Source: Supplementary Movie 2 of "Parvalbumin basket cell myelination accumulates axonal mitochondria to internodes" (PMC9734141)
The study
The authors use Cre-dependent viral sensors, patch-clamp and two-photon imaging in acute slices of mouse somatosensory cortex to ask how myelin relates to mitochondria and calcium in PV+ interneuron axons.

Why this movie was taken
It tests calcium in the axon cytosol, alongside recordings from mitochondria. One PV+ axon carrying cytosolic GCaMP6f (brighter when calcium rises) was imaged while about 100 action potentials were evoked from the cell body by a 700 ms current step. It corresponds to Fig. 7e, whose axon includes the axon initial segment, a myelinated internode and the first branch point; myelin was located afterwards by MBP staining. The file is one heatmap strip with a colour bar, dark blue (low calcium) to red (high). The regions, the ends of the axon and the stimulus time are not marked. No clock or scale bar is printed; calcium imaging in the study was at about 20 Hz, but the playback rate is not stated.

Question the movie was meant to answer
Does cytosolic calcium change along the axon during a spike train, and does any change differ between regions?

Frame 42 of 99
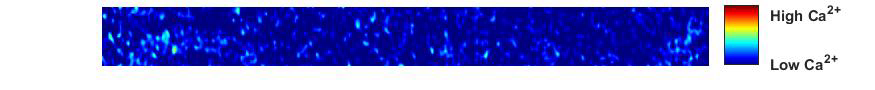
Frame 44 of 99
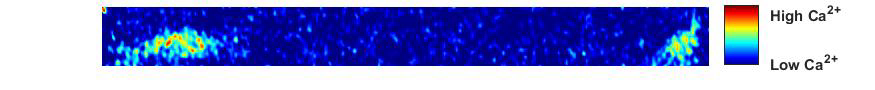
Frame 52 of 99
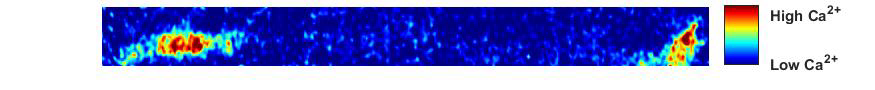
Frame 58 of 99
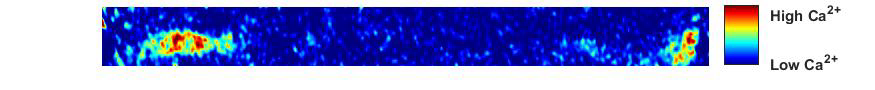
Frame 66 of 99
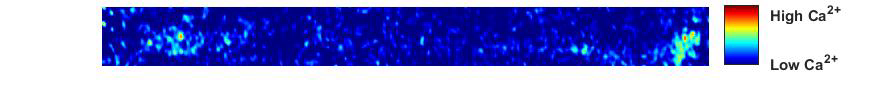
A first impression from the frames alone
Calcium rises in two separated axon stretches almost together, while the axon between them stays nearly silent. Seen: two patches brighten from frames 42-44 and reach the top of the scale, while the long middle shows only flicker in single frames; averages in the earlier notes put its rise near 2% of the patches' peak. Known: spikes cross such an axon within milliseconds and myelin covers most internodal membrane; the authors' legend reports responses in the initial segment and first branch point but not under the internode. Inference: spikes pass through the middle with little calcium entry, or entry there is cleared very fast. The contrast is close to all-or-none, which is stronger than simple dilution by diffusion would give. Clipping at the top of the scale means the true contrast could be larger.

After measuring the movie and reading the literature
Calcium rises mainly where axon lacks myelin
In one nerve fibre firing about 100 spikes, calcium rises strongly at its start and first branch, while the myelin-wrapped stretch between them shows only a few per cent of that rise, as the source paper itself reports.

What this movie cannot test comes first: it shows one axon, once, with no demyelinated control and no channel blocker. The contrast is seen; its cause is inferred.

The axon fired about 100 spikes while its calcium was imaged. Its two ends brighten together, both reaching half-maximum at frame 44 and rising to 0.62 and 0.57 of the scale. The middle, on a path drawn from frames before the response, rises only 0.0154, or about 4-5% of the patches after correction for the display's zero floor; off the axon the change is 0.0017. So the observation holds, though the middle is weak rather than silent. Clipping at the top is minor.

The main threat is that the middle holds too little sensor. A brightness proxy from resting noise gives a split answer. At x=290-430 it is 0.77 of the branch point, so weak signal there is informative. At x=200-290 it is only 0.15, with an interval including zero, and at x=150-200 the axon can hardly be seen. Silence in those parts cannot be separated from missing sensor. The small rise also differs: at x=200-290 it is brief and tied to the axon's path, while at x=290-430 it barely decays and the path-shift test is weak, so part may be drift or stray light.

"Close to all-or-none" goes too far. At the branch end calcium appears under the sheath about 4-10 frames late. Spread from the node would give such a lag, but a diffusion model fits little better than an instantaneous copy, neither fits well, and amplitude does not fall steadily with distance.

Myelin limiting calcium entry remains the best explanation, at about 0.75. It rests mainly on the paper's populations: 18 myelinated segments respond less than 24 unmyelinated and 28 cuprizone segments. The mitochondrial movie, 1 of 1 opened, agrees. Fast clearance is not excluded, though weak internodal mitochondrial responses argue against mitochondria as the sink.

The finding is already the authors' own. The movie legend and Fig. 7e report it, including "only a slight Ca2+ response at the MBP edge". The nearest independent paper opened found a similar internode contrast in pyramidal axons. Only the delay at the branch end is left, from one axon, and I score the finding low.

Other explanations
1. Too little sensor or poor focus. About 0.12 as the main cause. Disfavoured at x=290-430 (proxy 0.77 of the branch point, 5-95% 0.55-1.17), but NOT excluded at x=200-290 (0.15, -0.06 to 0.35) or x=150-200. The proxy assumes noise follows brightness in a zero-clipped difference display; raw fluorescence is needed.
2. Normal entry with fast clearance or more buffering. About 0.1. The weak internodal mitochondrial responses argue against mitochondrial uptake; pumps and parvalbumin are untested.
3. Display artefact. Below 0.03: the zero floor hides part of small signals, but the corrected middle is still 4-5%.
4. Spike failure across the internode. Disfavoured: the branch point rises and stays up with the initial segment. Spikes in the axon were not recorded, so occasional failures remain possible.
5. All-or-none boundary. Against: the branch end is graded and late. The proximal edge is abrupt (0.34 to about 0 between x=124 and 160), but lies beside the poorly visible stretch.

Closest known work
PMC9734141 (source, opened): same axon, contrast and conclusion, including the slight edge response.
PMC7380941 (passages opened), nearest independent paper: L5 pyramidal axons; internodal calcium an order of magnitude smaller than at initial segment and node for a-EPSPs, and smaller for single spikes. Differs in cell type and stimulus.
PMC12440785 (passages opened): L5 nodes; calcium largely nodal but broader than sodium; lateral diffusion or paranodal entry left open. It cites Grundemann and Clark 2015 (node-confined, Purkinje) and Zhang 2006 (uniform, optic nerve), which I did not read; the former was unavailable.
PMC5326753: opened, no matching passage.
Left as new: only the timing of the weak signal at the branch end, in one axon.

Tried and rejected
Response-guided path, replaced by a pre-stimulus path and checked with shifted paths. My first claim that sensor is adequate over all of x=200-450: withdrawn for x=200-290 after the bootstrap. Half-maximum time for x=300-430: rejected as noise (frame 41). Top clipping as a major distortion. Splices or repeats: none seen. Diffusion as proven: not supported.

